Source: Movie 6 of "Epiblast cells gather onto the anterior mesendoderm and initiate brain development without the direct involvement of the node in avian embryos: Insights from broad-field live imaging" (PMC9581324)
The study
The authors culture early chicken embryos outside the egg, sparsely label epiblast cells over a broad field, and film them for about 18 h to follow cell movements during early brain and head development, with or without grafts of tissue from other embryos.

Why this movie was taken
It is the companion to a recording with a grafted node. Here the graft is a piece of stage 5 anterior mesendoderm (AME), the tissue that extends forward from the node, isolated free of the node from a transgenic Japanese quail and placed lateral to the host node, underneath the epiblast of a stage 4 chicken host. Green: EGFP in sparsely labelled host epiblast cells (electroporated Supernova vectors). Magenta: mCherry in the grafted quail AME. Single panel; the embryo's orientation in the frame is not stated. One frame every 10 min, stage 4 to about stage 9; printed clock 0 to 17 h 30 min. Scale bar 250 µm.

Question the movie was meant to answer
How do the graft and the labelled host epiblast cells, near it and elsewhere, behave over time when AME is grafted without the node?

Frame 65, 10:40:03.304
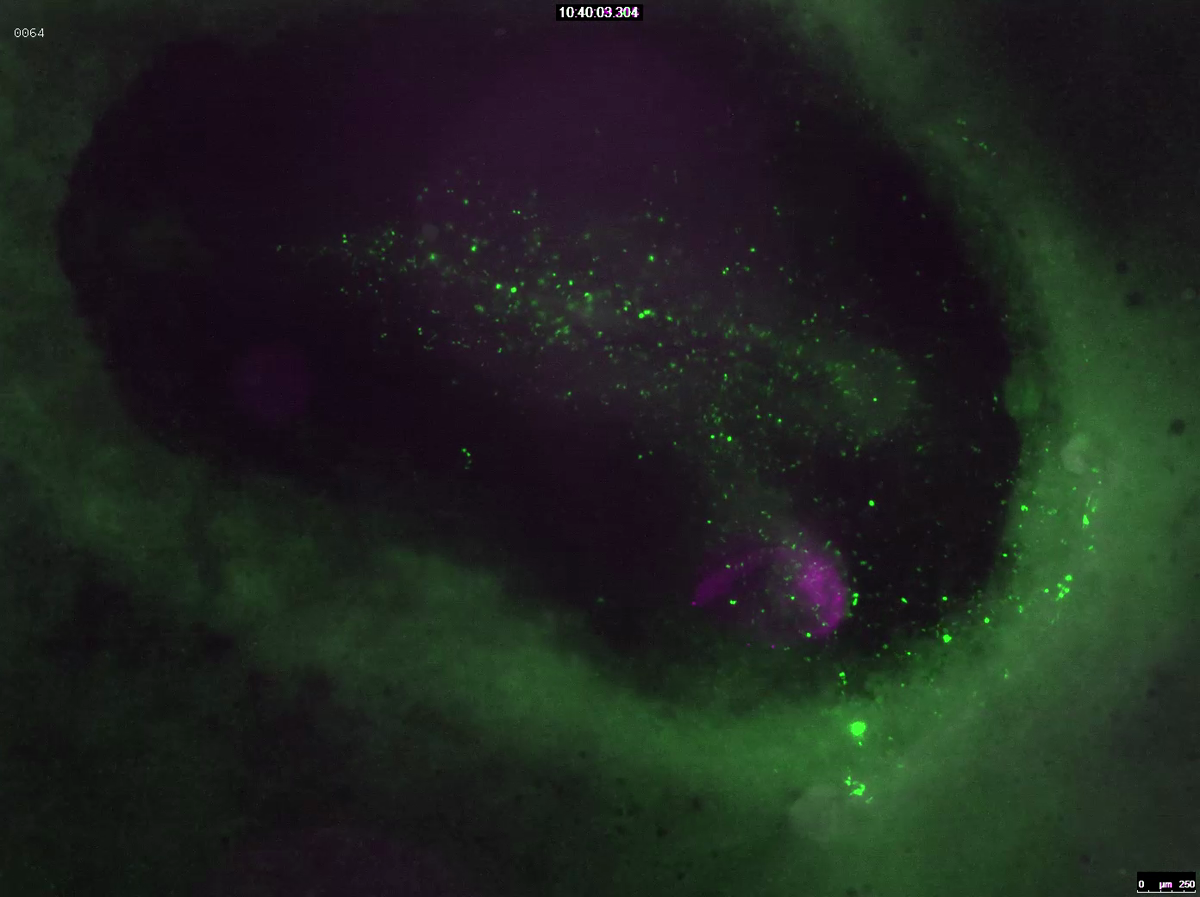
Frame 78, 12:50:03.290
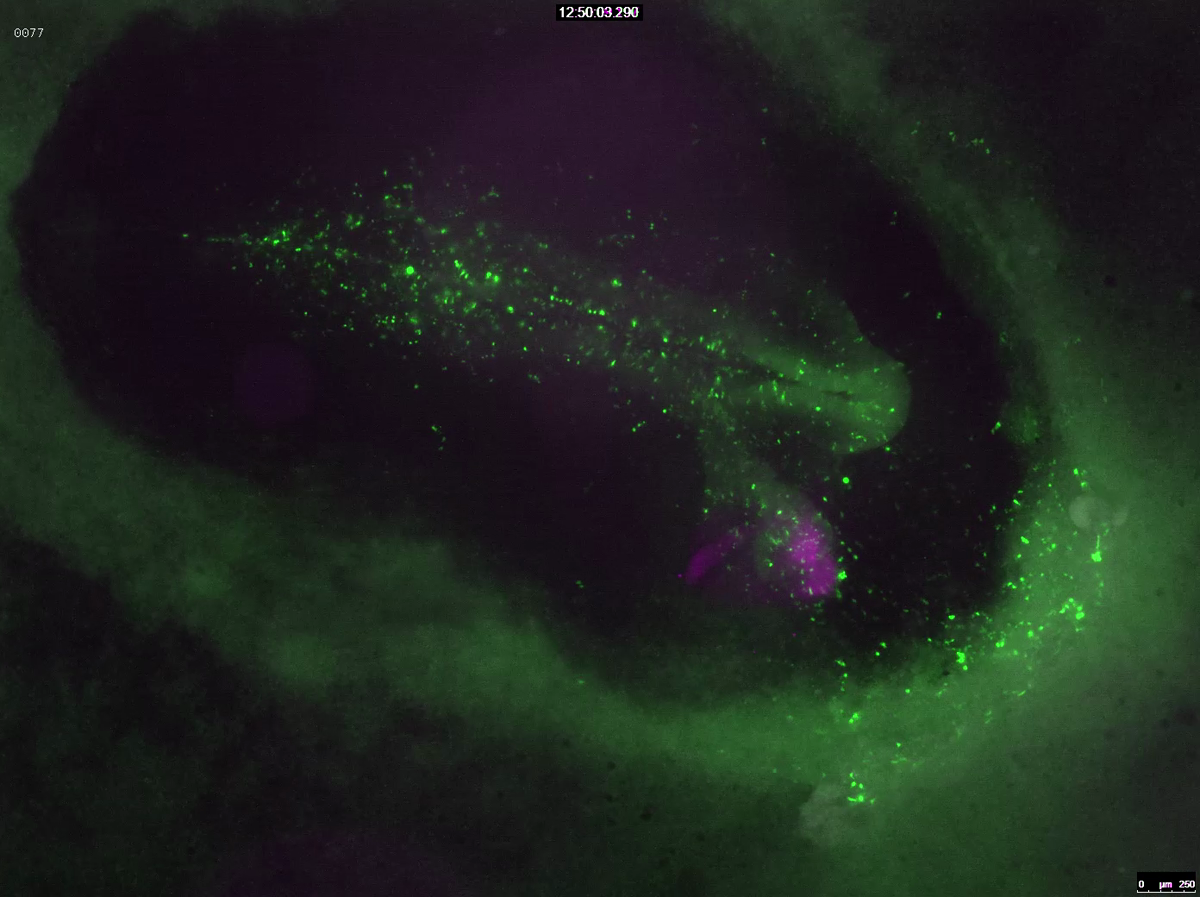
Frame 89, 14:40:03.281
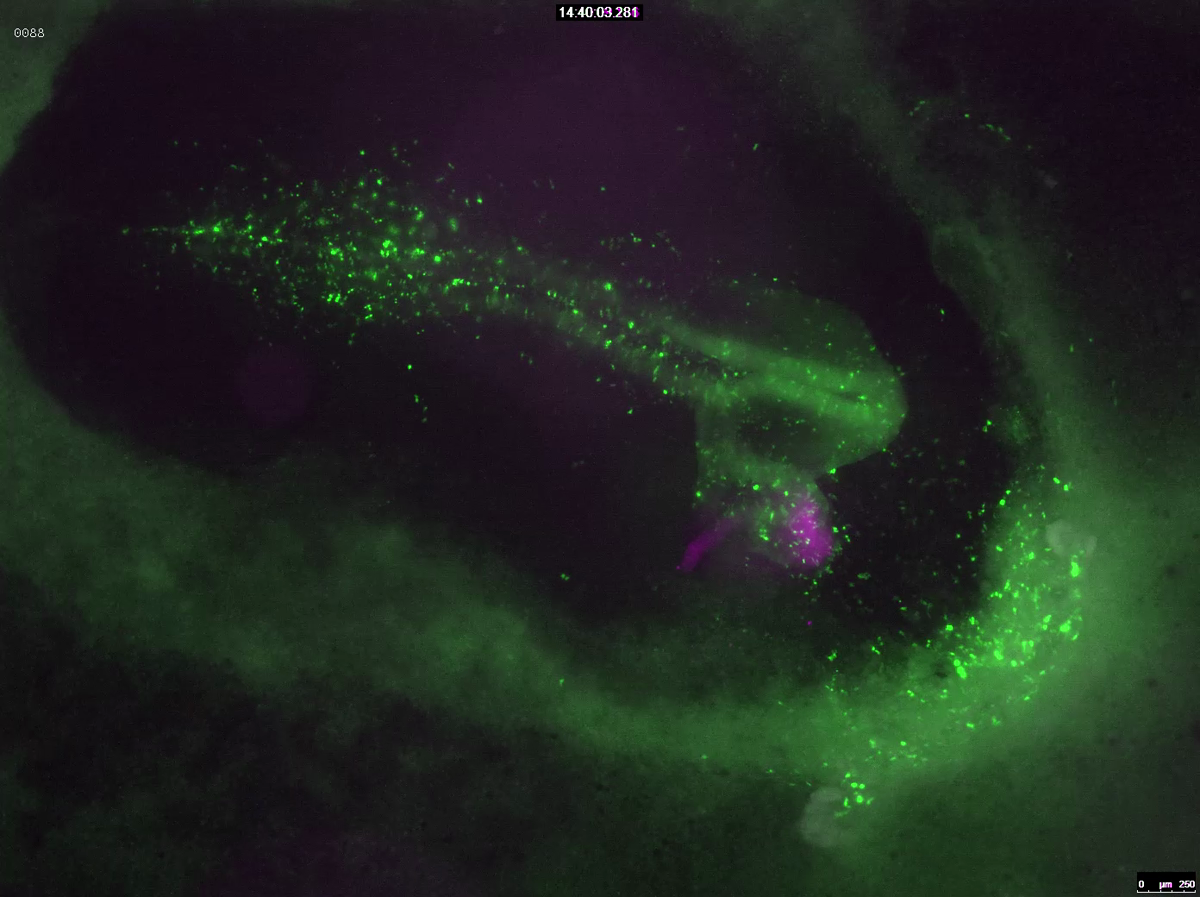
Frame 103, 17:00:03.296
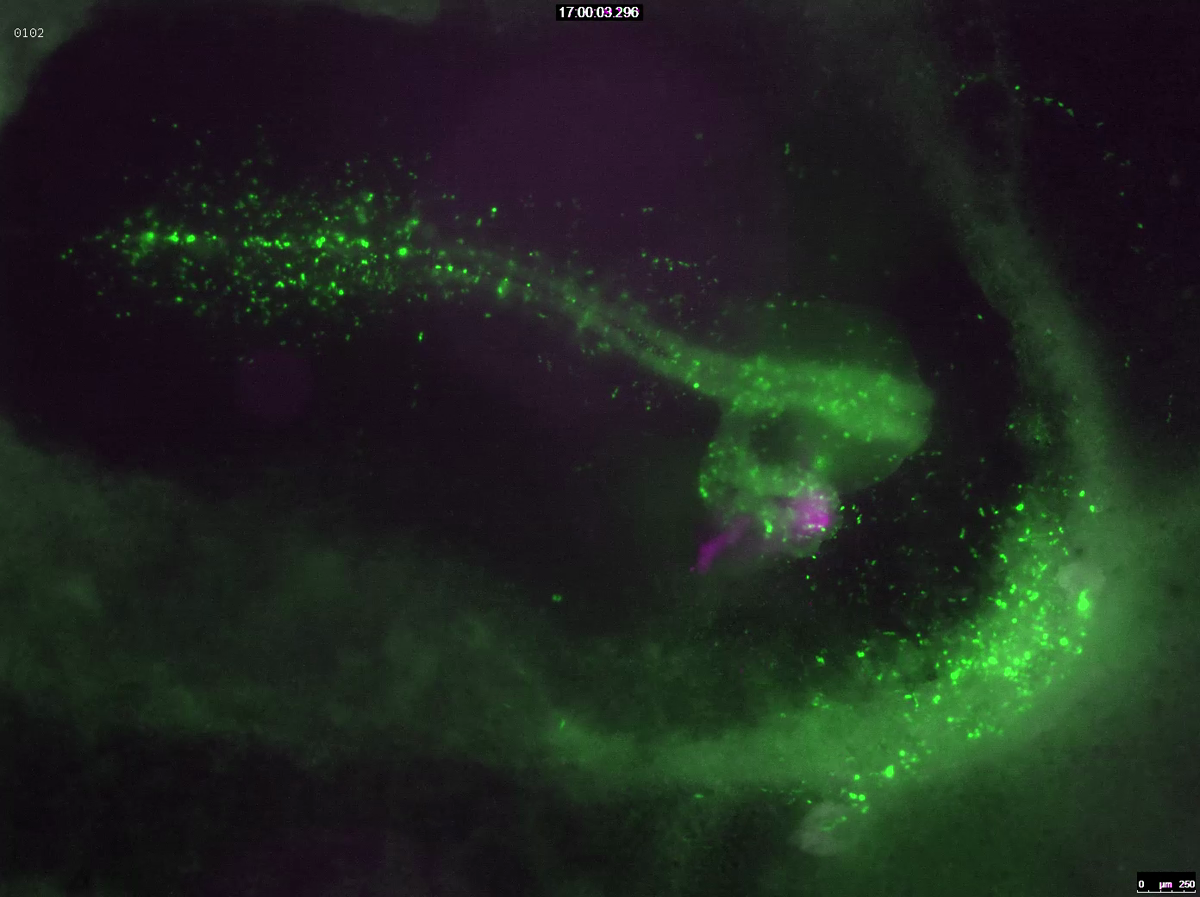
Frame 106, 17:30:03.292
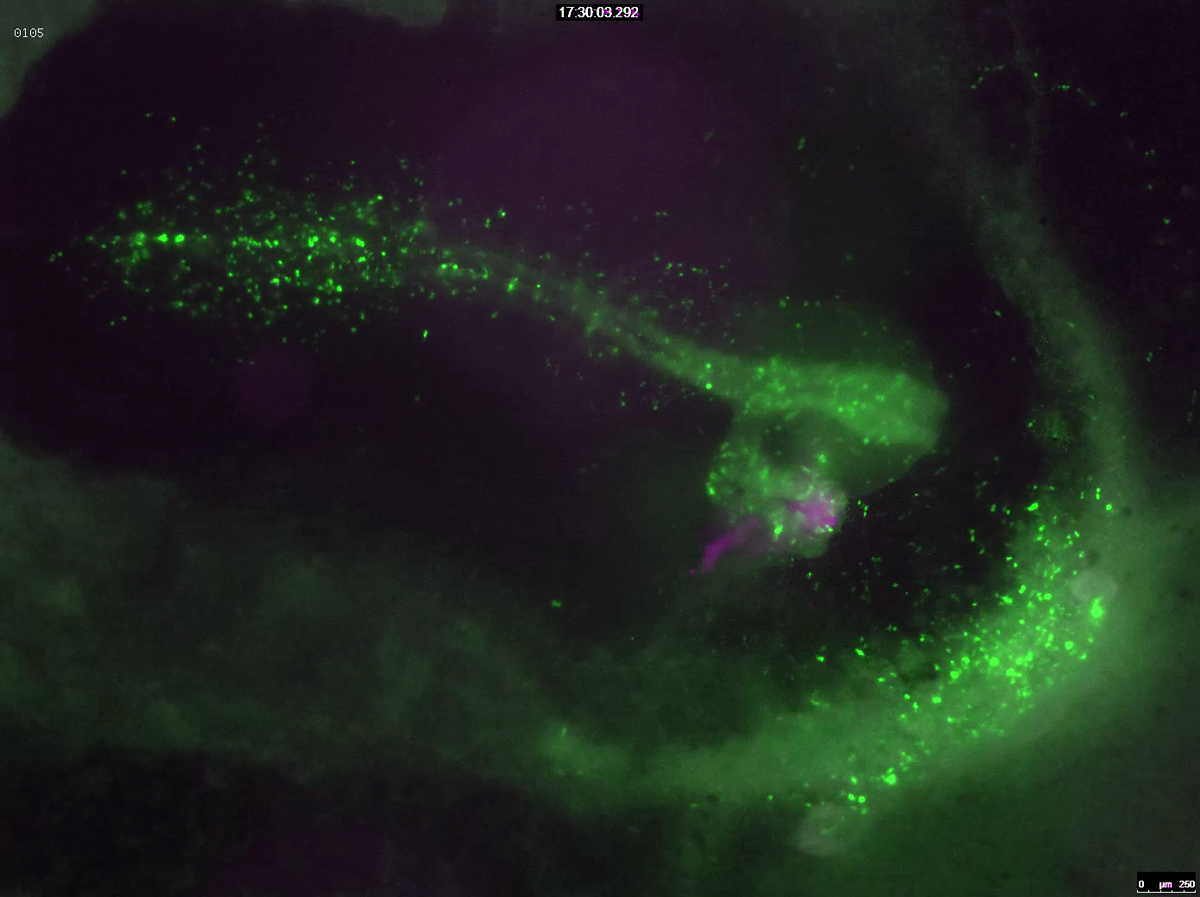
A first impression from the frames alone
Two neural-like domains fuse at both ends and close a ring around a sparsely labelled island. Frames: a bridge first joins the back of the patch to the host plate. From about frames 82-89 the anterior margins of host head and patch also come to touch or nearly touch. A dark, sparsely labelled area is then enclosed on all sides and persists while shrinking. Inference: two gathering centres close together share epiblast posteriorly, and the cells between them stay excluded as an island of head ectoderm. This is a topology that simple recruitment toward one graft would not predict. The shared margin could be a true tissue boundary or just two overlapping domes.

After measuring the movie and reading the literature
Skin pocket trapped between host and extra brain
In one chicken embryo, a shrinking patch that is probably ordinary head skin becomes closed in between the host brain and a graft-induced extra brain, behind by the already reported join of the two brains and in front apparently by the swelling side of the host head; a second fusion of brain tissue there is untested.

What cannot be settled comes first. This is one embryo, seen in a single widefield view, with no marker of tissue type. Fusion and skin identity are therefore inferences.

When anterior mesendoderm is grafted beside the host node, nearby epiblast gathers over it and makes a second brain. The first reader saw a dark patch between the two brains become enclosed and proposed fusion at both ends around an excluded island.

The enclosure is real in the image. The rear bridge is present by frame 64; the front is open until about frame 74, then closes, and from frame 86 it is stronger than the rear. The pocket shrinks from 68 to 20 thousand µm² by frame 106, mostly lengthwise, and three filter sizes agree.

The description needs correcting. At frames 88-98 the pocket is about as bright as the mirror flank of the host head and holds more labelled cells; it looks dark because its walls brighten. Nor is it shown to be sealed. Of 10 tracked cells inside at frame 86, 3 could be followed to the end, and all 3 were outside: 2 in the front wall, about 250 and 310 µm forward, and 1 beside the second brain. The other 7 were lost, 5 were last seen inside, and some labelled cells remain there. Continuity of pocket and front wall thus rests on two cells.

The simplest reading is that the front wall is the graft-side flank of the host head. Such a flank exists on the other side, and cells in the pocket move forward with the host head, 147 against 217 µm. Against it, this flank becomes twice as bright as its mirror. Approach of the two brains explains the shrinkage only in part: between frames 88 and 100 the distance falls 144 to 123 px while the area roughly halves.

A fainter pocket occurs in the one other graft movie, though my measure is not specific there. The ungrafted Video 2 has none by eye.

The source paper reports the rear fusion and shows this pocket unlabelled in Fig. 5B panel d. Its stained embryos show a pale gap between brains. The parent paper, PMC9017232, describes two separate anterior heads fused at the rear (n=12), approaching axes, and head ectoderm between them that stays still; the forward movement seen here does not sit easily with the last point. The island is thus essentially known. What remains is closure at the front in projection, in one embryo, and that paper's Fig. S11, which I could not view, may already show it. Sections, or SOX2 and DLX5 staining, would decide.

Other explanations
1. True anterior neural-to-neural fusion making a neural ring (about 0.12). For: front flank twice its mirror brightness. Against: the parent paper classes this embryo with those making two separate anterior heads fused at the posterior end (n=12); 3 of 3 stained AME-graft embryos in Fig. 6A show no labelled anterior join. 
2. Projection overlap of two domes at different depths (about 0.13). For: widefield single view; contact appears as domes rise. Against: the outline keeps one sharp notch from about frame 86 to 106 and two cells move from pocket into flank; neither excludes overlap. 
3. The pocket is unlabelled neural plate (about 0.04). Against: its level is about 45 v 110-140 for neural folds; brightness is not a fate marker. 
4. Display or focus artefact (about 0.01). General green background falls 54 to 15, raising contrast, but the basin is stable across three filters.

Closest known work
PMC9017232 (Yoshihi et al. 2022, Development; opened in passages) is the nearest and reports this recording as its Movie 8. Same: remote grafts give two separate anterior heads fused at the secondary brain's posterior end (n=12; Fig. 5B,D); the axes approach each other; intervening 'brain-separating head ectoderm' is named and said to stay still (Fig. S11). Differs, and all that is left as new: closure of the front of the notch in projection, and forward movement of a few cells from the pocket, in 1 embryo. Fig. S11 could not be viewed and may already show this. 
PMC9581324 (source; opened): same posterior fusion; pocket visible in Fig. 5Bd, not described. 
PMC6849862 (conjoined twinning review; not opened, opening only): fission versus fusion, not this experiment. 
Searches 17, 18, 22, 23, 27, 28 gave nothing closer.

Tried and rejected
Special scarcity of labelled cells in the pocket: rejected, the mirror flank has fewer. A sealed, excluded compartment: not supported, 3 of 3 cells followed to the end were outside (of 10 inside at frame 86). Shrinkage explained by the brains' approach alone: rejected on re-check, the shrinkage is mainly lengthwise. Basin depth as an independent test in Video 5: rejected as non-specific. Loss of the pocket at frame 106: seed error in a check, corrected in a check.

